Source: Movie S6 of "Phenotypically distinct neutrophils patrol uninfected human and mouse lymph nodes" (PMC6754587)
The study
The authors use flow cytometry, confocal imaging and intravital two-photon microscopy to study neutrophils in mouse and human lymph nodes, including how they might get there and what they do.

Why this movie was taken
It is part of the tests of entry routes. PNAd is a molecule on high endothelial venules that lymphocytes use to enter lymph nodes. Neutrophils from LysM-GFP mice were transferred intravenously, and the popliteal lymph node of the living recipient mouse (strain not stated for this movie) was filmed after local laser damage. Two conditions are labelled: without (- αPNAd) and with (+ αPNAd) a blocking antibody to PNAd. They are probably shown one after the other, following a text card. Green: transferred neutrophils, with their movements drawn as green tracks. Purple: laser damage. Grey-white: collagen. Z stack 70 µm; about 45 min per condition, played at 10 fps, with a printed clock; frame interval not stated. Scale bar 50 µm.

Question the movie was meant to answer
How do transferred neutrophils behave in the lymph node after laser damage, and does blocking PNAd make any difference to their number or movement?

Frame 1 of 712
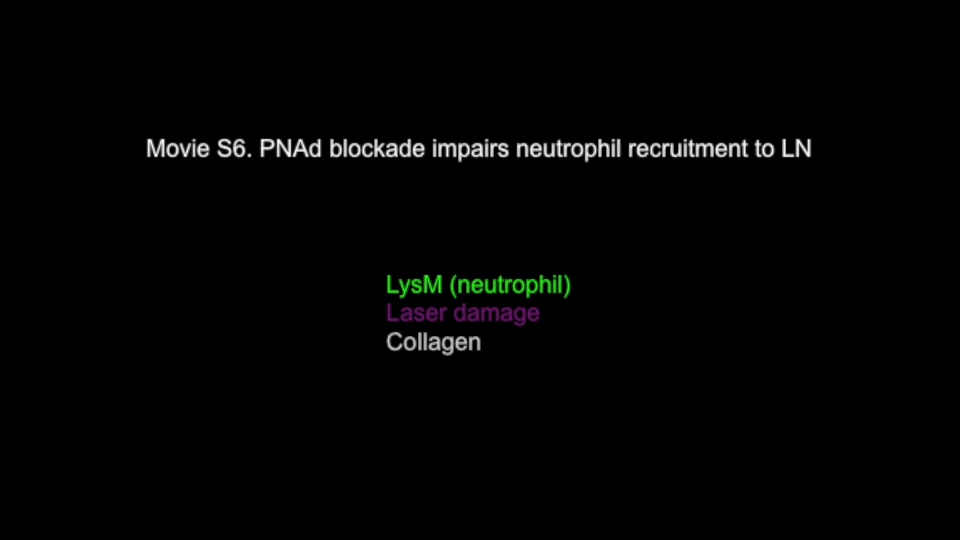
The popliteal lymph node drains the hind paw, and blood-borne cells reach its tissue mainly through high endothelial venules. The endothelium there displays PNAd, a set of sulphated, sialylated sugars on mucin-like proteins. In lymphocytes, L-selectin binds PNAd and lets the cell tether and roll, before chemokine-triggered integrins arrest it and it crosses the wall. Neutrophils also carry L-selectin, so they could use the same door, although inflamed vessels can offer other selectins and lymph vessels provide another route.

Laser injury supplies the demand. In other tissues, dying cells release signals such as ATP and formyl peptides, and the first neutrophils to arrive relay the call with leukotriene B4, drawing others into a swarm. If the recipient carries no reporter of its own, which is not stated, LysM-GFP marks only donor cells delivered by the blood; collagen should outline the capsule and fibres. Blocking PNAd therefore tests entry: fewer cells with normal migration would point to the vessel wall, whereas slower or misdirected cells would suggest a change within the tissue.

No tissue is visible yet, only a card naming the signals. Its title claims that blockade impairs recruitment, which is the authors' conclusion, still to be checked against the cells.

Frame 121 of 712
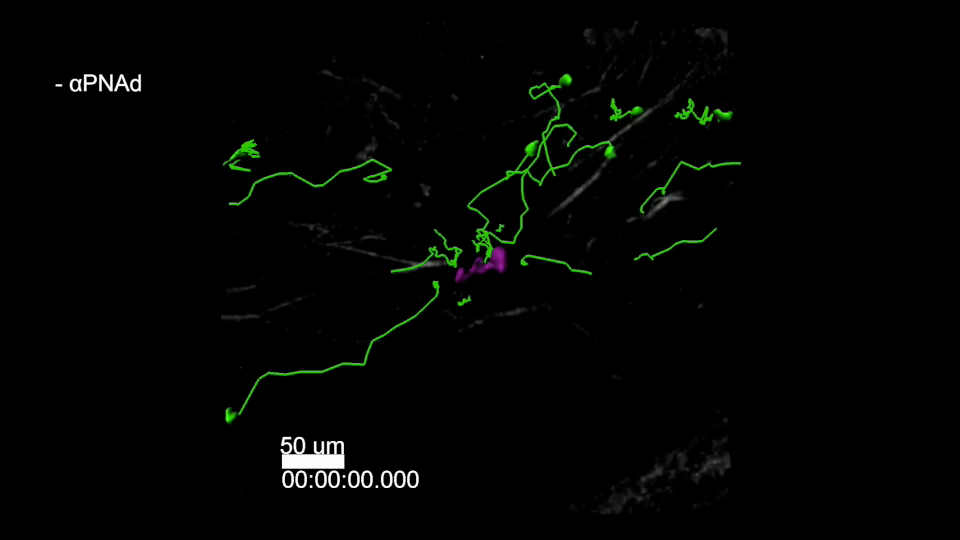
With PNAd left unblocked, donor neutrophils are already in the node as recording starts: at clock zero about six GFP-positive cells lie scattered, the nearest about 80 µm from the laser lesion and none touching it. They must have left the blood earlier or still be inside vessels, which are unlabelled here, so entry itself is not seen.

Since no time has elapsed, the drawn paths must preview journeys still to come. A neutrophil at the border of the imaged field begins a path almost 200 µm long in a straight line, fairly direct, that finishes in a tight knot beside the lesion. This suggests a cell polarising up an attractant gradient, then halting where the signal is strong. Other paths also tangle at the wound margin, but two cells far from it have compact, wandering paths, so attraction is probably not uniform. Several paths have no cell yet, implying that more neutrophils will enter the imaged volume, from vessels or neighbouring tissue.

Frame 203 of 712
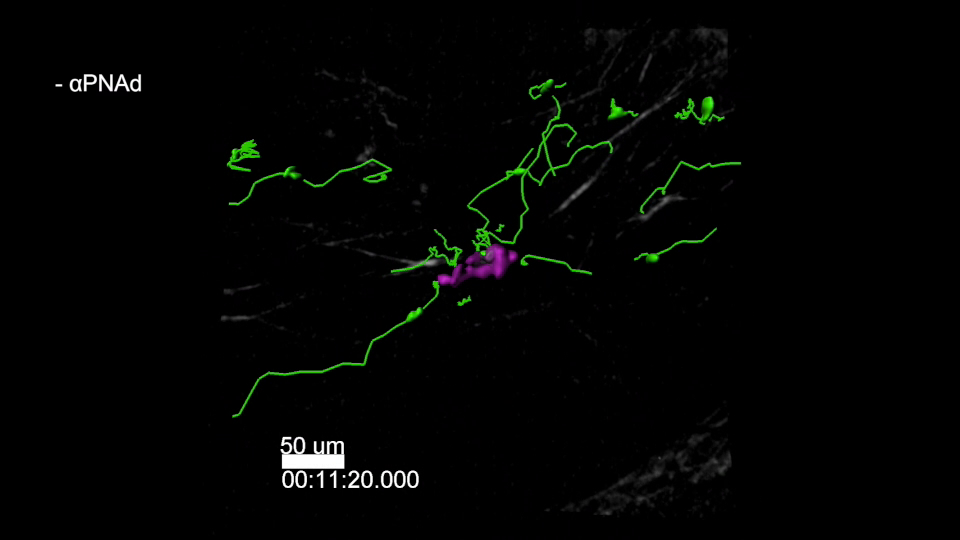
Two neutrophils are now homing on the lesion from opposite sides, which makes chemotaxis more likely than chance drift. One reaches the damage by about seven minutes, then shrinks to a sliver of GFP, so it has probably moved into or behind the lesion. The neutrophil from the field border covers roughly 170 µm, at about 15-20 µm/min before slowing to around 10 near the wound. Such speeds suit amoeboid crawling, driven by actin at the front and myosin at the rear. A third comes within about 55 µm by eight minutes, then stalls and turns aside, so nearness to the wound does not guarantee arrival.

Two more neutrophils appear near opposite field borders and crawl inward, so some of the predicted recruits have come, probably from neighbouring tissue rather than by crossing a vessel in view. Several others stay local, changing shape and probing: perhaps they sense too little attractant, or are held by adhesion.

The damage signal holds steady for four minutes, then spreads as the first neutrophil arrives, from about 40 to 66 µm long and twice the area. Spreading cell death or gathering host cells could do this, and neutrophils may contribute. This is the unblocked baseline, so PNAd's role remains untested.

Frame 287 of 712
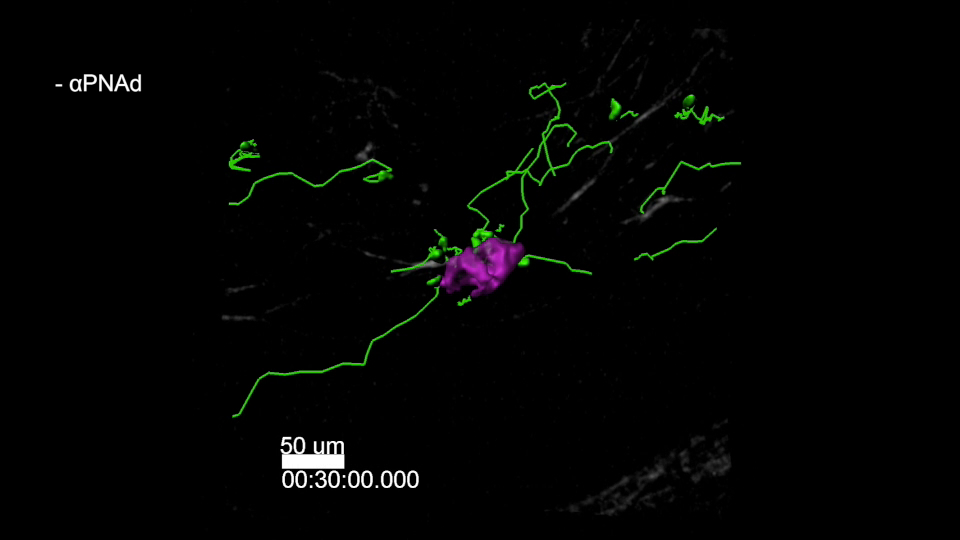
The neutrophils have moved from searching to gathering, forming a small, loose swarm: by 30 minutes about six GFP-positive bodies border the lesion, where only a sliver showed before. Some crawl in through the field. The neutrophil from the field border reaches the wound by about 15-17 minutes and stays. Another stops looping roughly 120 µm away, then crawls in at about 10 µm/min, as if an attractant had newly reached it. Its arrival after earlier ones fits a leukotriene B4 relay, but persistent damage signals would also explain it. Others surface within about 45 µm of the margin with no approach seen, from another depth or an unlabelled vessel; in other nodes neutrophils leave nearby venules for a laser wound within an hour [PMC4401519]. In other swarms, receptor desensitisation helps neutrophils stop [PMC8648768], which may be why these settle.

Not every neutrophil responds: one halts roughly 80 µm short, and three distant ones still probe locally. A neutrophil approaching from one side vanishes, and another appears nearer the wound minutes later; they may be the same cell, so tracks could overcount recruits. The damage signal nearly doubles in area again, mostly by thickening rather than lengthening.

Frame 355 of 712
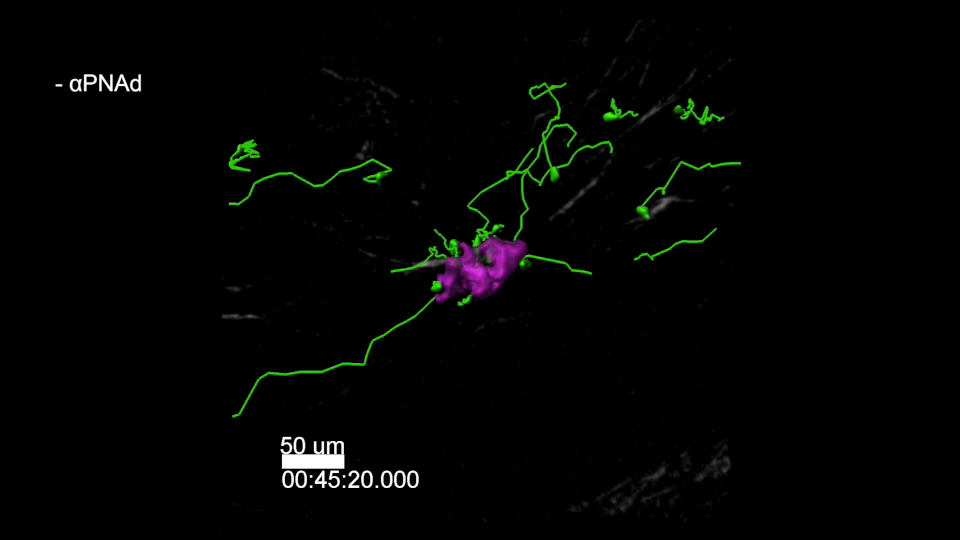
The swarm has stopped growing and is now holding its place: through 45 minutes about six neutrophils remain around the lesion, shifting by about 10 µm or less, and one GFP-positive body shows through a hollow in the damage signal, supporting the idea that some cells work inside it. The lesion's growth slows to about 15% in area over these 15 minutes, after nearly doubling in the previous interval, so spread of the damage levels off as the swarm settles. The neutrophils may be clearing debris at contact, though uptake is not visible.

Recruitment continues, but more weakly. One neutrophil enters from the field border at 32 minutes, covers about 90 µm at roughly 7 µm/min, and is beside a collagen fibre still about 100 µm from the wound. Another appears inside the field at about 39 minutes, loops, then turns toward the lesion, and a small GFP-positive body surfaces just off the wound margin at about 38 minutes. Either may have left an unlabelled vessel, or come from above or below the imaged depth. The non-responders still probe locally, so the attractant probably remains short-ranged or fades. This completes nearly the whole unblocked baseline.

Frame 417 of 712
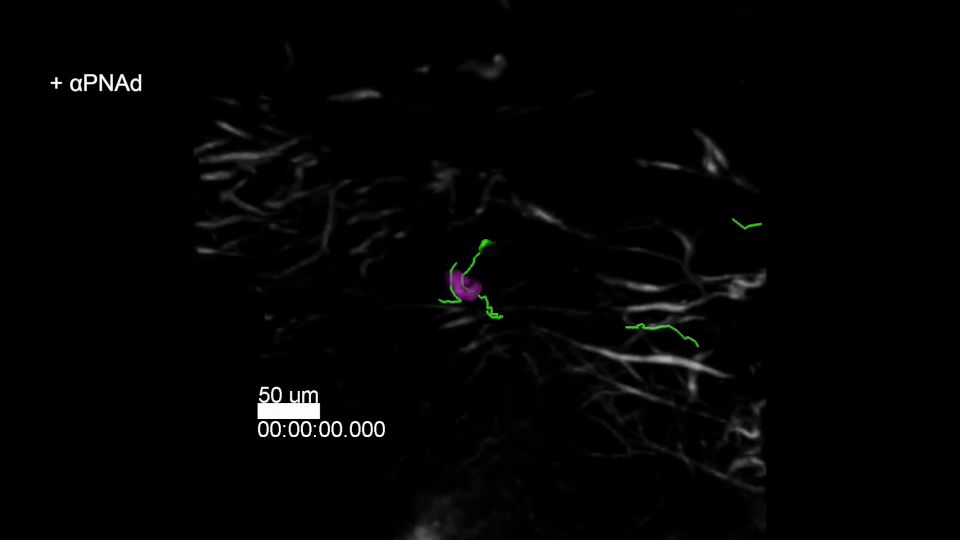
The comparison now starts again in a second node field, with antibody masking PNAd, and far fewer donor neutrophils are available: one GFP-positive cell lies about 20 µm from the lesion at clock zero, against about six in the unblocked field. Because the shortfall exists before any filmed response, it fits reduced earlier entry from blood, with L-selectin probably unable to tether cells to the venule wall. That assumes the antibody was given early enough, which is not stated.

The previewed paths suggest that navigation survives: the visible neutrophil will cross the lesion and linger just beyond it, and a second path hugs the wound. Two other short paths lie well over 100 µm away. About four paths in all, against roughly a dozen before, points to the vessel wall more than to crawling.

The smaller number is not due to a smaller view, since this field is about 470 µm wide against 415 µm. The lesion is more compact, about 30 µm across, but covers nearly the same projected area as the unblocked one did at clock zero, so the visible injuries start similar. Their depth and laser dose are unknown, however, and the denser collagen suggests a different region or depth.

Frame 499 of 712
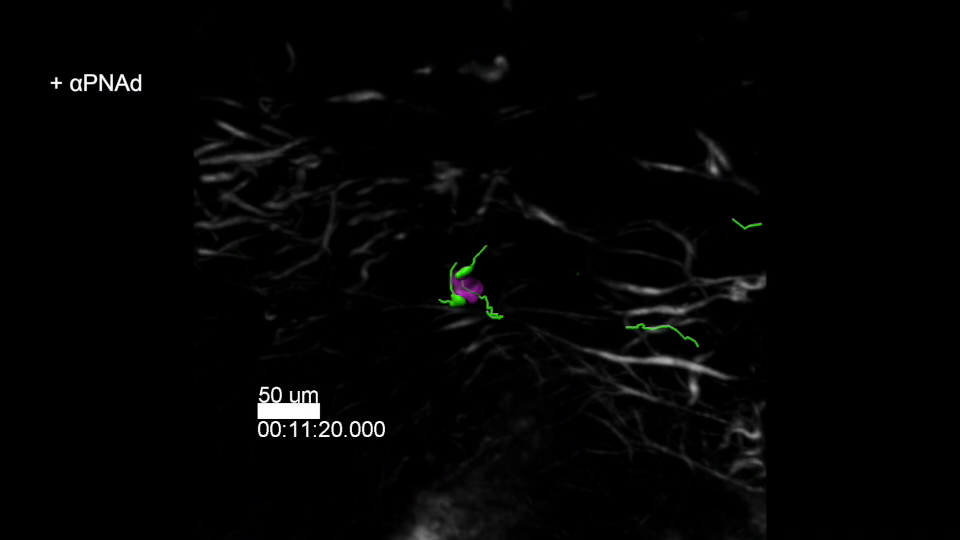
Neutrophils can still find and hold the wound with PNAd masked, though only two do so here. The first crawls straight toward the lesion, covering about 14 µm in two minutes, then slows to 1-2 µm/min as it nears and touches the edge by about eight minutes. This deceleration probably reflects strong attractant or adhesion near the damage.

A second neutrophil, absent at 5:20, is beside the lesion at 8:00 and slides along its flank at about 8 µm/min to the opposite end by 11:20. With no approach seen, it probably rose from outside the imaged depth; escape from an unlabelled vessel cannot be excluded, nor a PNAd-independent route.

Sensing and motility therefore persist. Both cells are slower than the 15-20 µm/min long-range runner seen without antibody, but they are already close to the wound, so that is no fair test of crawling. The lesion stays near 28 µm, whereas the unblocked one had widened by eight minutes; fewer gathering cells or milder injury could explain this.

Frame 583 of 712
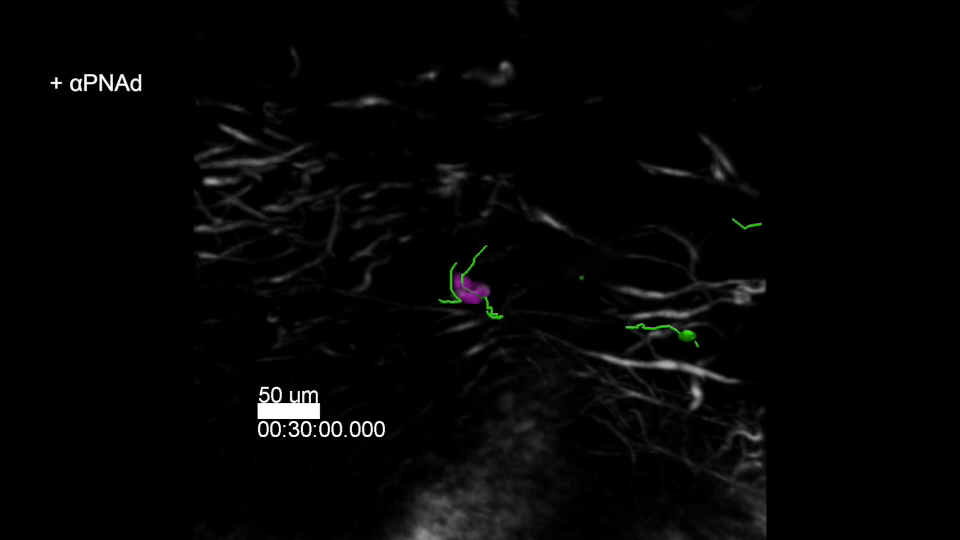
With PNAd masked, no swarm builds: the two neutrophils at the wound sink largely from view instead of being joined by others. The flank-hugging neutrophil drops from open view between 12:00 and 12:40, but a faint GFP crescent persists at that spot through 30:00. It has probably slipped mostly out of the visible depth rather than left, so it may still be holding the margin. The first neutrophil stretches over the damage at about 16:00 and is hidden by 17:20. A GFP-positive body then shows through the damage signal from about 18:40 to 21:20, farther along its previewed route, so it has probably crawled into or under the lesion, as one seemed to do without antibody. A sliver at the far margin after 27 minutes may be the same cell.

By 30:00 about six neutrophils bordered the unblocked lesion; here at most two remain, neither openly visible. Too few cells may arrive to sustain a leukotriene B4 relay: in zebrafish wounds, its synthesis is switched on mainly in neutrophils clustered on dead tissue [PMC7372224]. A shallower injury would also explain this, as the lesion still spans only about 30 µm.

A new neutrophil appears by 28:40 among collagen fibres roughly 180 µm away. Its origin is unseen, so entry is reduced at most, perhaps not abolished.

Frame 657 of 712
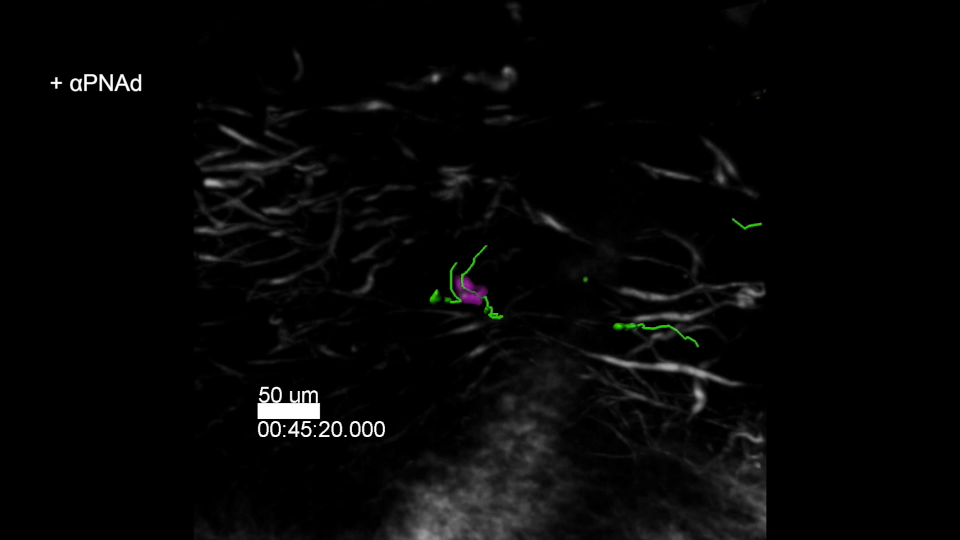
With PNAd masked, the few neutrophils at the wound stay close to it, but too few join them to make a swarm. The first neutrophil probably went through the lesion, or above or below it: a GFP-positive body emerges at its far margin at 32-33 minutes and settles by about 36 minutes some 30 µm from the lesion's centre. After 42 minutes it moves back about 10 µm toward the wound and shrinks to a sliver. Another neutrophil brightens at the opposite margin at about 43 minutes, exactly where the faint crescent persisted after the flank-hugging cell was lost, then moves outward to within 20 µm of the edge. It is probably that cell returning to view, not a new recruit.

Among the collagen fibres, the distant neutrophil crawls inward at about 10 µm/min, slows after 34 minutes, then elongates, still roughly 115 µm away. Another neutrophil shows at the field border only from about 38 to 41 minutes.

At the matched 45-minute point, about two neutrophils are near this wound, against six without antibody. As these two are probably the same cells that came first, the contrast lies more in supply than in retention. Host macrophages can cloak a wound and prevent swarming [PMC7372224], so a lesion that never spread, still near 28 µm, and one field per condition leave this unproven.

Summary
Neutrophils reach lymph node tissue from blood, then crawl toward damage. PNAd on high endothelial venules could capture them through L-selectin, but vessels are unlabelled and no crossing was seen, so the movie shows mainly the crawling. Without antibody, about six donor neutrophils were present at clock zero. By 11 minutes one had reached the lesion and another was closing on it after roughly 170 µm at up to 15-20 µm/min, while a third stalled short. By 30 minutes about six bordered it in a small, loose swarm, some having surfaced close to the wound unseen; it held to 45 minutes while late arrivals slowed. This fits chemotaxis toward damage signals, perhaps relayed by leukotriene B4.

With PNAd masked, one neutrophil was visible at zero and two touched the lesion by 11 minutes. Both were lost from open view by about 17 minutes, but probably stayed: one left a faint GFP crescent at the margin and reappeared there at about 43 minutes, and a GFP-positive body emerged beyond the lesion at 32-33 minutes on the other's route. A distant neutrophil crawled inward. No swarm formed by 45 minutes.

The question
The movie answers partly. Transferred neutrophils crawl toward laser damage and gather there. With PNAd blocked they are fewer: one against six at clock zero (frames 417, 121), about four paths against a dozen, and about two near the wound against six at 45:20 (frames 657, 355), although the blocked field is slightly larger and the two lesions begin with nearly equal projected areas. Directed crawling persists (frames 499, 657), so supply looks more affected than navigation; speed cannot be compared fairly. The early deficit fits impaired entry, which was not filmed. One field each, unknown lesion depth, different collagen, and unstated cell dose and antibody timing prevent a firm conclusion. The title's claim is supported, not proven.

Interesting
The two lesions start alike in area, but the unblocked one grows about fivefold, from about 40 to 75 µm long, beginning at about five minutes as its first neutrophil arrives, and slowing once the swarm settles. The blocked lesion stays near 28-30 µm. Neutrophils may enlarge the injury, or a deeper burn may both spread and draw more cells. The growth is clear, its cause is not; equal laser doses with and without neutrophil depletion, plus a death dye, would separate these.

Some neutrophils in the unblocked node probed locally throughout while others crossed the field to the wound. They may lie beyond the gradient, be held by adhesion, or remain inside vessels. The difference is clear, its cause uncertain; vessel labelling and calcium reporters would help.

With PNAd masked, two neutrophils probably stayed within about 30 µm of the wound for over half an hour without drawing a crowd. In zebrafish, leukotriene synthesis starts mainly in clustered neutrophils [PMC7372224], so a relay may need a minimum cell number. Confidence is low, since cells were hidden at times; varying donor number at fixed lesion size, and blocking leukotriene B4 receptors, would test it.

